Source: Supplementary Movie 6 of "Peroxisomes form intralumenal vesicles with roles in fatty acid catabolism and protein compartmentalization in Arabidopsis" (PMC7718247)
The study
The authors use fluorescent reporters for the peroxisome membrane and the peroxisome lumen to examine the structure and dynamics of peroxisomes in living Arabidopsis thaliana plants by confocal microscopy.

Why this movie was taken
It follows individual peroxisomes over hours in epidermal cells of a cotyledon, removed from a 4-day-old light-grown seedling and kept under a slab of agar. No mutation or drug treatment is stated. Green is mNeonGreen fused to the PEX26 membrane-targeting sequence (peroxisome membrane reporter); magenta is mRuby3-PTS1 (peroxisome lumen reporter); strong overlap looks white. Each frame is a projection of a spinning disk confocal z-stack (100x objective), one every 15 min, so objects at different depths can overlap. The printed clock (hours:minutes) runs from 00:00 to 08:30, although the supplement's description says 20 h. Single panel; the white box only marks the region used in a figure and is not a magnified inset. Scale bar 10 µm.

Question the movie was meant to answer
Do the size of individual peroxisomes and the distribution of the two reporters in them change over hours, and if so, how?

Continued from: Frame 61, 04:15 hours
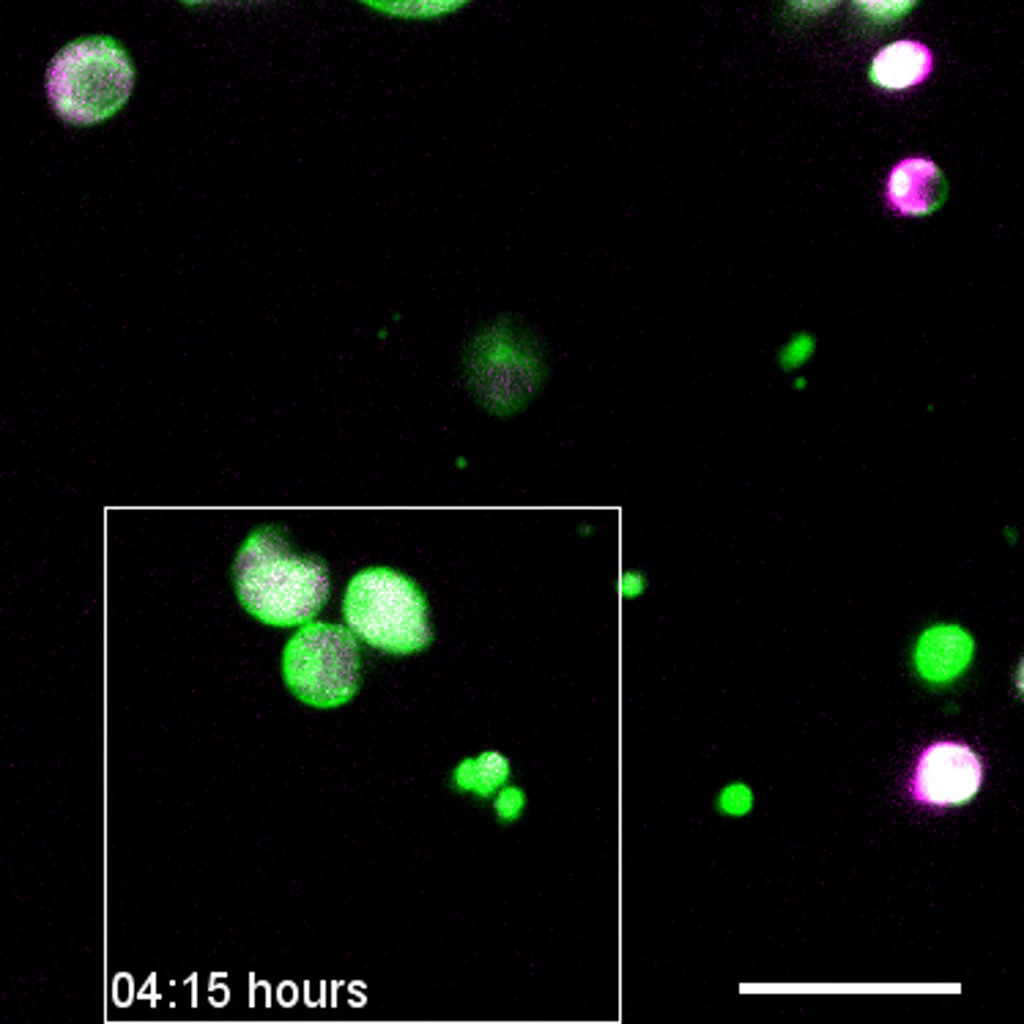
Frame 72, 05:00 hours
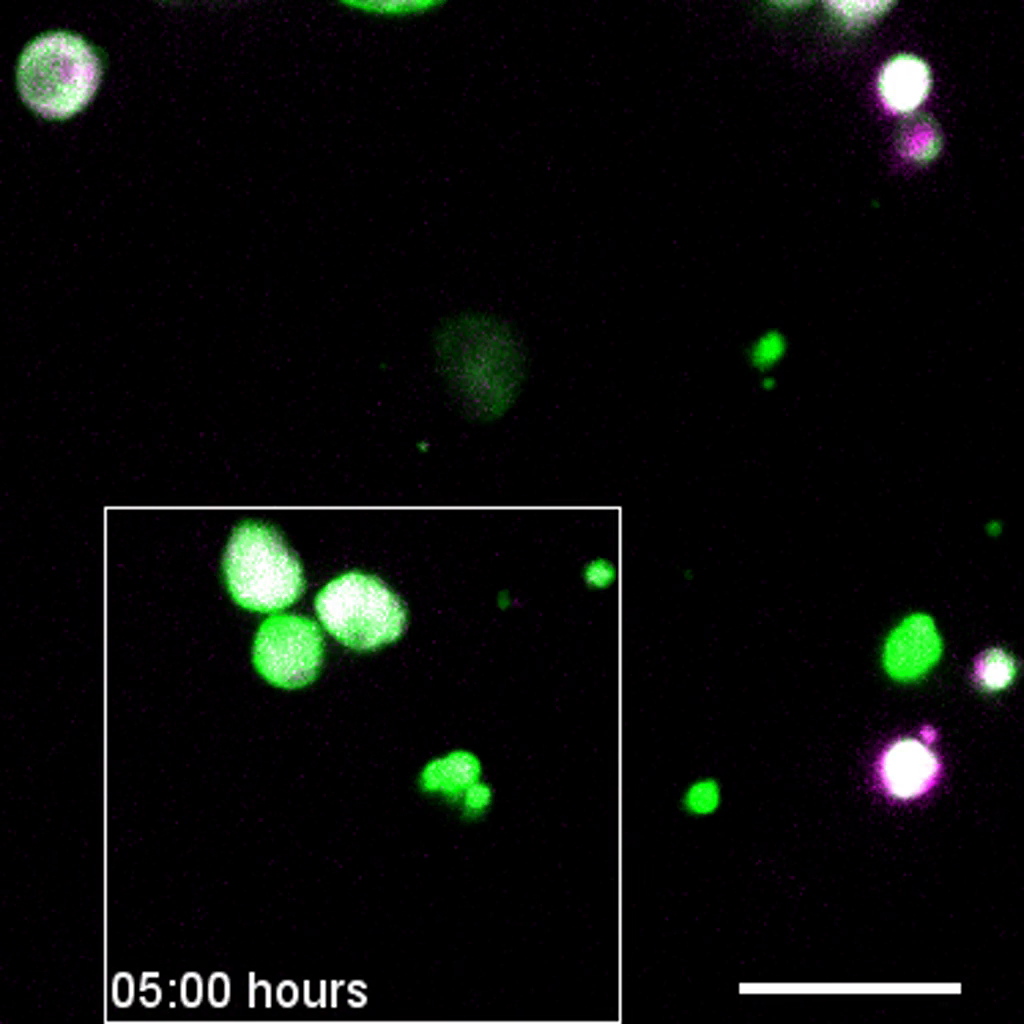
The left trio member loses its notch while still shrinking, becoming smooth and egg-shaped. The notch persists at 04:30, becomes shallow by 04:45 and is gone at 05:00, so my "lasting deformation" turns out to be reversible. Its width falls from about 4.3 to 3.7 µm. Surplus membrane may have been drawn inside, or a pressing neighbour may have moved away; no detached piece is visible.

Both reporters are now dense almost throughout this body, and the lower member narrows from about 3.6 to 3.2 µm as it brightens too. This fits loss of lumenal volume with protein and membrane retained. The right member elongates more than it shrinks, and a lumen-poor patch opens at its underside by 05:00.

The compact body with the lumen-poor pocket dims and appears smaller from 04:30, while still apart from its lumen-rich neighbour, and comes against it only by 04:45. Its dimming therefore began before contact, which argues against transfer; loss of contents or movement out of the imaged depth could explain it. The outlines remain distinct.

A tiny lumen-labelled satellite is again distinct beside another compact body at 05:00. If it is the earlier one, overlap explains its disappearance better than fusion; new budding is also possible.

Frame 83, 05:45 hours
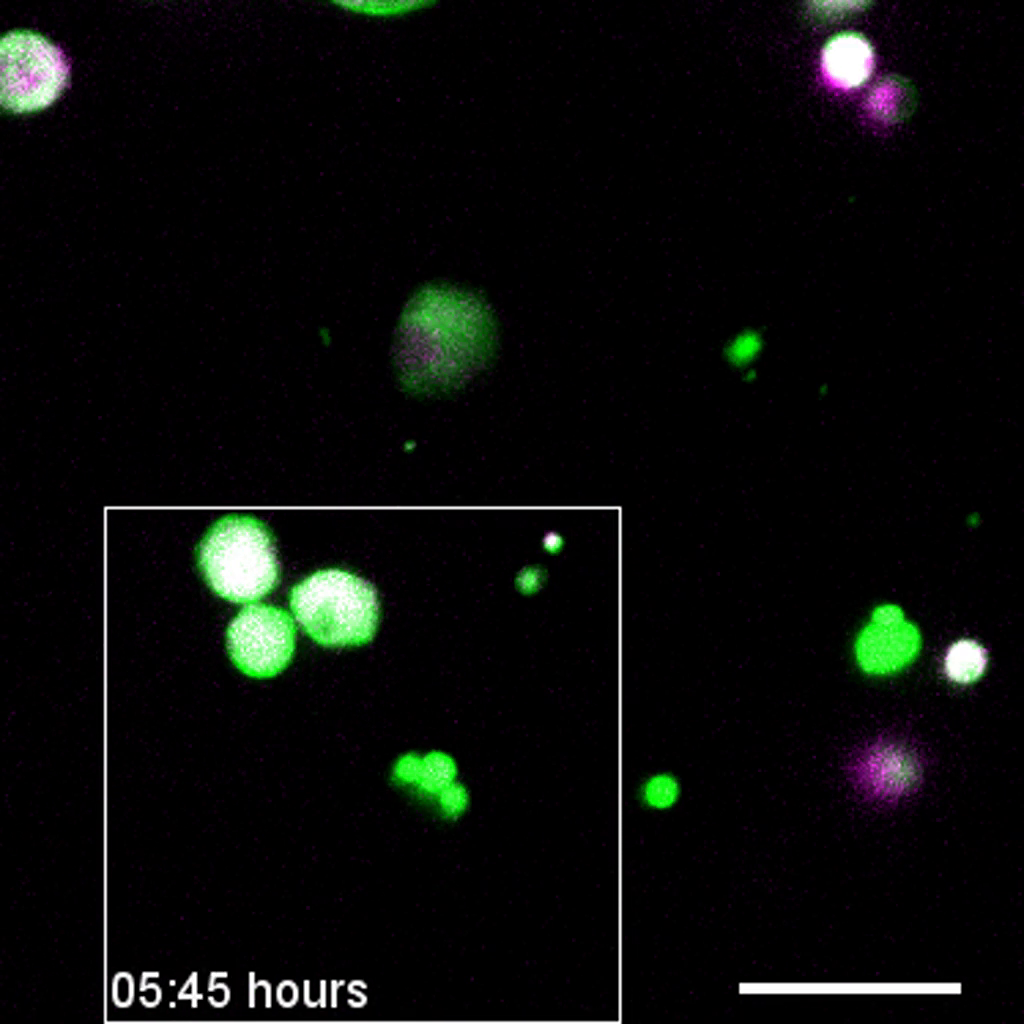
The trio's peroxisomes have almost stopped shrinking: the left member stays about 3.7 µm wide and rounds up, while the lower one narrows only from about 3.2 to 3.1 µm. The lower one gains visible lumenal signal. In the left one, a membrane rim now surrounds a nearly uniform bright core, so lost volume has probably packed protein and internal membranes tightly, perhaps near a limit. The right member is not evenly packed: the lumen-poor patch at its underside stays through 05:45, probably an internal compartment. All contacts persist without merging.

The satellite-bearing compact body shows two lumen-rich projections by 05:15, which lie at different sides by 05:30. They could be tethered small peroxisomes or buds; no detachment is resolved. By 05:45 the body is dim, broad and blurred, so it probably left the imaged depth. The dimmed compact body noted at 05:00 brightened before dimming again, making permanent loss of contents unlikely there too.

A membrane-rich, lumen-poor body next to it develops a distinct round lobe after 05:15. Budding is possible, but a touching neighbour sliding out of overlap fits its earlier tapered tip.

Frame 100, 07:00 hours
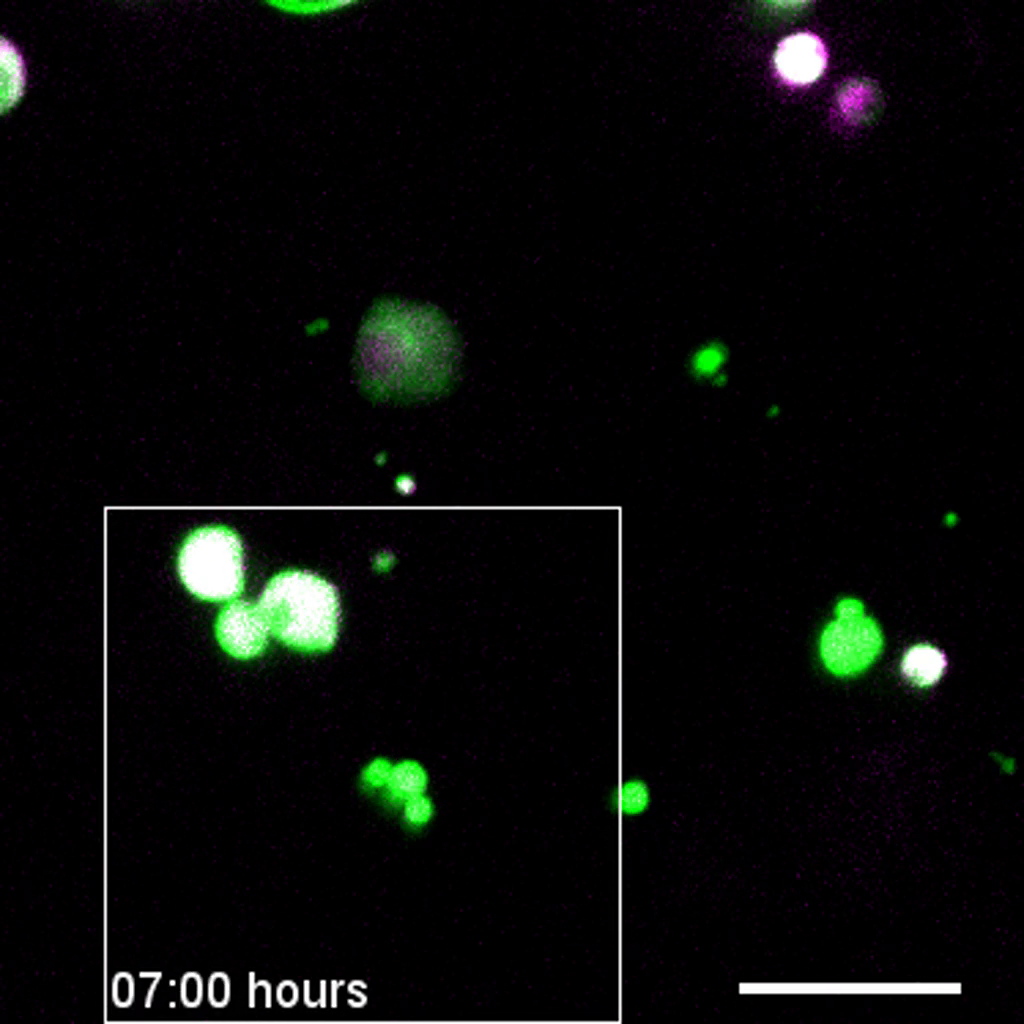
The trio is still losing volume, so my 05:45 idea that it had nearly stopped, perhaps near a packing limit, was wrong. The left member holds its width until 06:00, narrows from about 3.6 to 3.2 µm by 06:15, and reaches about 3.1 µm at 07:00. The lower one falls from about 3.1 to 2.5 µm, while the right one changes much less. Lumenal reporter brightens in the left and right members, consistent with retained protein becoming denser, though saturated membrane signal hides internal detail. A lumen-poor bay now lies in the right member beside the lower one; an internal compartment or overlap could explain it.

The membrane-rich body does the opposite: it keeps its size of about 3 µm while its lumenal signal rises about 1.5-fold. It is probably importing PTS1 protein. A nearby lumen-free punctum stays blank, so the whole field has not simply brightened. Its lobe disappears by 06:15 and reappears at 07:00, favouring a mobile neighbour over budding.

The satellite-bearing body returns brightly at 06:00–06:15, then fades to haze, confirming movement in depth rather than destruction. The dim, lumen-rich peroxisome briefly shows lumenal reporter ringing a poorly filled centre, supporting an internal compartment that excludes it.

One tiny dual-labelled peroxisome travels about 4.5 µm in the last 15 minutes, probably along actin, while compact bodies keep their size.

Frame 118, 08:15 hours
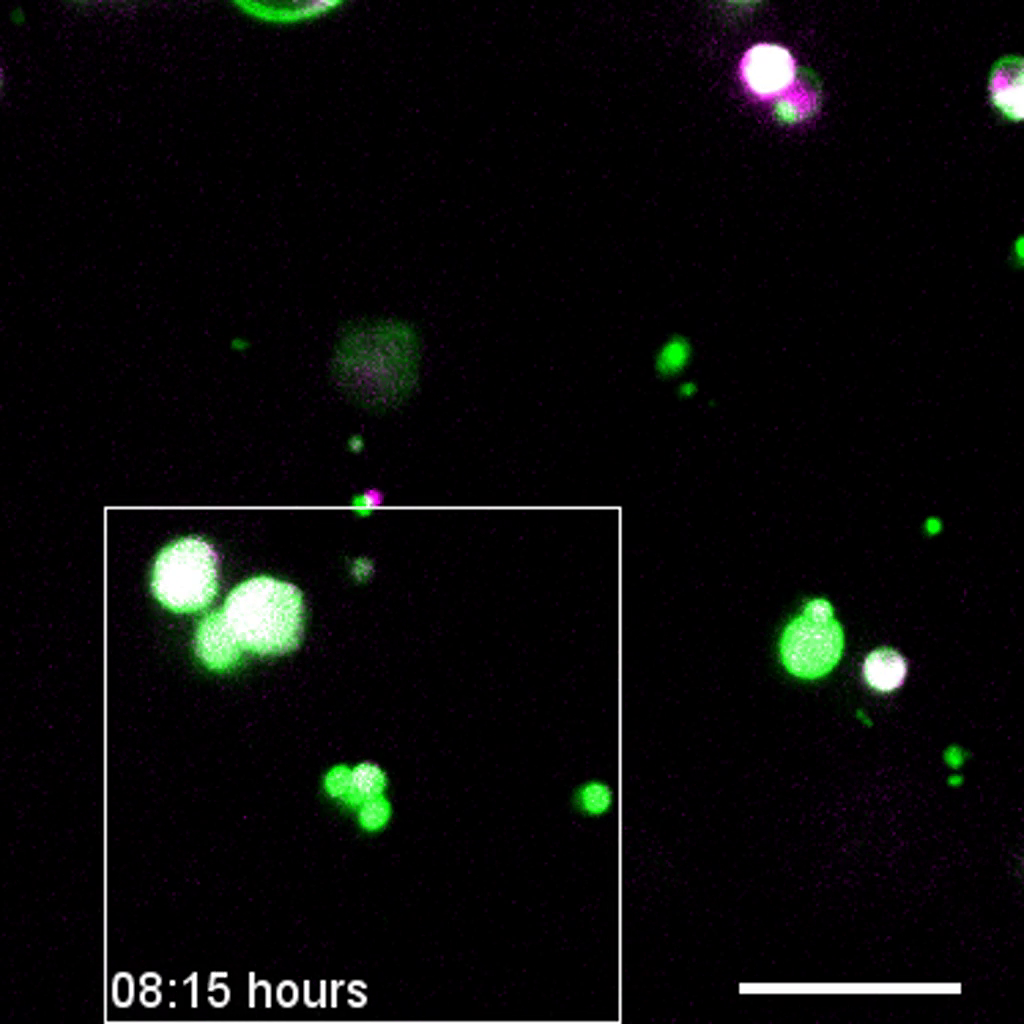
The membrane-rich body keeps filling while the trio holds its size. Its lumenal signal rises about 1.6-fold over this interval and it does not shrink, as expected if imported PTS1 protein is accumulating in a peroxisome that began nearly empty of it. A lumen-free punctum stays blank throughout. In the trio, the left member stays just over 3.0 µm wide and the right one about 3.6 µm, while the lower one shows no clear narrowing, though overlap hides part of it. After hours of volume loss this may be a plateau, but an earlier pause proved temporary.

The lumen-poor zone in the right member is probably an internal compartment rather than overlap, because it moves to the underside at 07:15, returns by 07:30, then disappears by 08:00. The right member ends more evenly filled, with no sign of merging.

The membrane-rich body's lobe is lost from the outline at 07:45 and returns at 08:15, now with more lumenal signal than its host, strengthening the case for a separate, mobile peroxisome.

The tiny dual-labelled peroxisome moves back and forth; its offset reporters at 08:15 probably reflect motion between exposures. The large, dim body near the trio fades and blurs, so depth drift could explain its apparent narrowing.

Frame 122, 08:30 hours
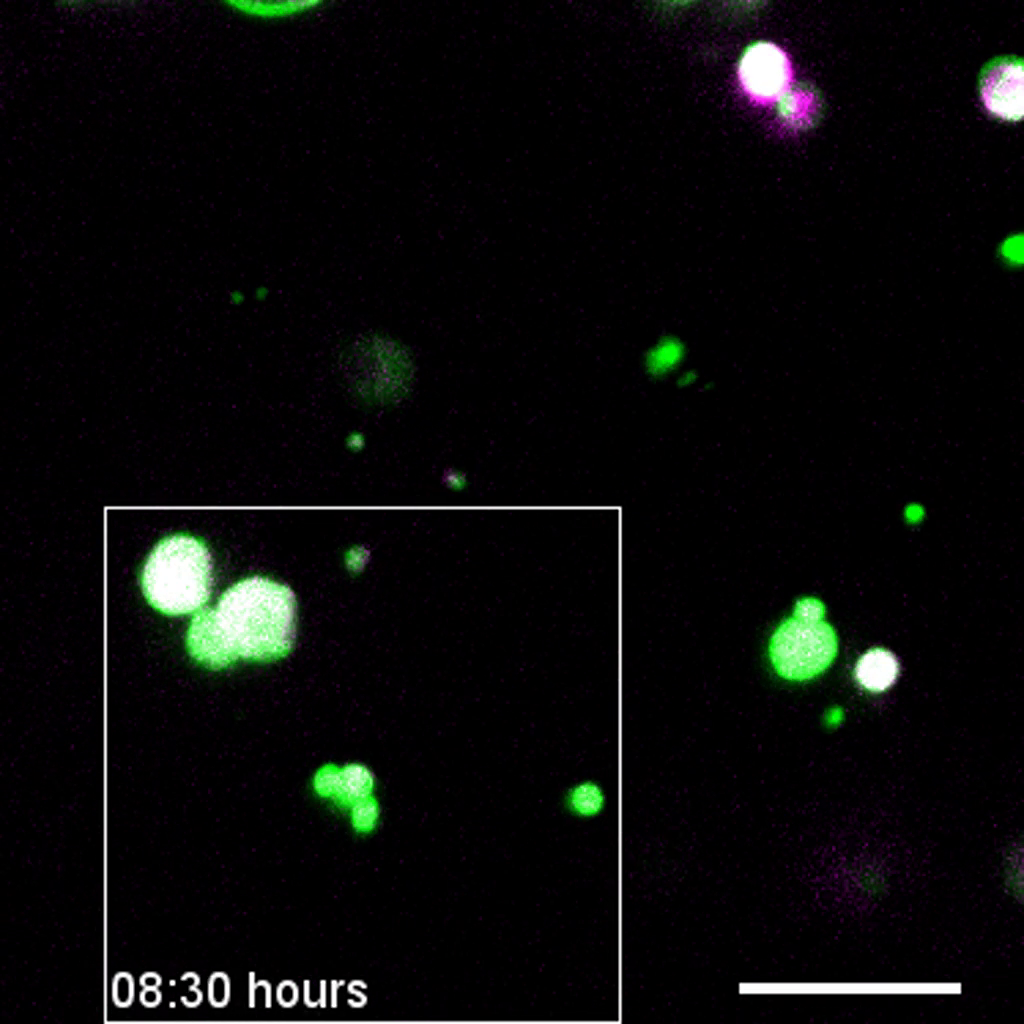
The trio's peroxisomes again hold their size: the left member measures about 3.2 µm across and the right one 3.6 µm, differences from 08:15 being too small to read. At 02:45 the left member was about 6.2 µm wide but flattened to 5.6 µm. Allowing for that, it has since lost about 80% of its volume and two-thirds of its outer surface, so much membrane was probably taken inside or removed. Falling demand for oil breakdown could drive this, although detachment or hours of imaging could contribute.

A membrane-rich zone reappears along the right member's underside; an internal compartment or the lower neighbour's overlap could explain it. The lumen-rich pair's dimmer member shifts its membrane-rich patch toward the contact, yet the two remain distinct. The membrane-rich body keeps its newly raised lumenal signal. Its lobe persists but no longer clearly exceeds its host in lumenal signal, weakening that argument for a separate peroxisome. The tiny dual-labelled peroxisome apparently moves about 4 µm.

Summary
Cotyledon peroxisomes import PTS1 proteins into a lumen bounded by one membrane, where fatty acids from stored oil are oxidised. At 00:00 several were 6–11 µm across, with membrane reporter in the rim and in mobile internal rings and clumps that probably represent vesicles. Some internal regions excluded lumenal reporter (02:00–02:45), so internal membranes probably divide the lumen; another movie of this study shows similar holes with a lumenal reporter alone. The trio lost volume unequally, the right member earliest. The left member fell from about 8 to 6.2 µm by 02:45, folded inward at 03:15–04:45, was smooth by 05:00, paused near 3.6 µm until 06:00, then dropped to just over 3 µm and plateaued. From 00:00 to 04:15 the trio's projected area more than halved while its summed membrane signal stayed within about a tenth and its summed lumenal signal rose by about half. Protein and membrane were therefore probably kept while fluid left. Compact, lumen-rich bodies stayed near 2.5–3 µm, and one membrane-rich body gained lumenal reporter instead of shrinking. Contacts formed and broke, but I saw no resolved fusion or division. Reduced oil breakdown may drive the shrinkage, although detachment, the agar mount or imaging could contribute.

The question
Yes for size: large peroxisomes shrink over hours. The 00:00, 01:30, 03:30, 05:45 and 08:30 frames show the left trio member narrowing from about 8 to 3.2 µm, over 90% of its volume if roughly spherical. Compact ones beside them do not shrink, which argues against a simple focus change. A second movie of the study, at lower magnification on another microscope, also shows large peroxisomes shrinking, less steeply, while small ones stay small. For distribution the answer is partial. Membrane reporter moves from a rim plus discrete internal structures (00:00–02:45) to dense, nearly even overlap with lumenal reporter (05:45–08:30). With summed membrane signal kept as the outline contracts, membrane probably moves inward. Saturation and projection hide whether vesicles persist, fuse or disappear, and 15-minute intervals miss their formation. Cause is untested, and 08:30–20 h is not shown.

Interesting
1. The left member loses over 80% of its outer surface, if roughly spherical, yet no detached piece is visible and the trio's summed membrane signal does not fall while it can still be read. Its reversible notch could be surplus membrane folding inward, or an oil body pressing in. The notch is certain, its cause is not. Imaging every few seconds with an oil-body dye and a cytosolic marker would distinguish these.

2. Membrane-rich, lumen-poor bodies fill with lumenal reporter while keeping their size. In the lobed one it rises about 2.5-fold from 05:45 to 08:30, and in the three-part cluster about twofold. A lone punctum stays blank throughout, and bleaching of membrane reporter could not raise the lumenal signal. They may be young or slow-importing peroxisomes acquiring PTS1 cargo. The rise is clear; import as its cause is probable, since movement in depth could add to it. A photoconvertible PTS1 reporter, followed in normal and *pex5* seedlings, would test this.

3. One compact body repeatedly carries a membrane-rich cap and, from 02:45, a lumen-poor pocket; both change sides. Internal membranes may pack to one side while the organelle rotates; motion between exposures probably explains the offset outlines at 03:30. I am moderately sure. Simultaneous two-channel imaging, then correlative electron microscopy, would decide.

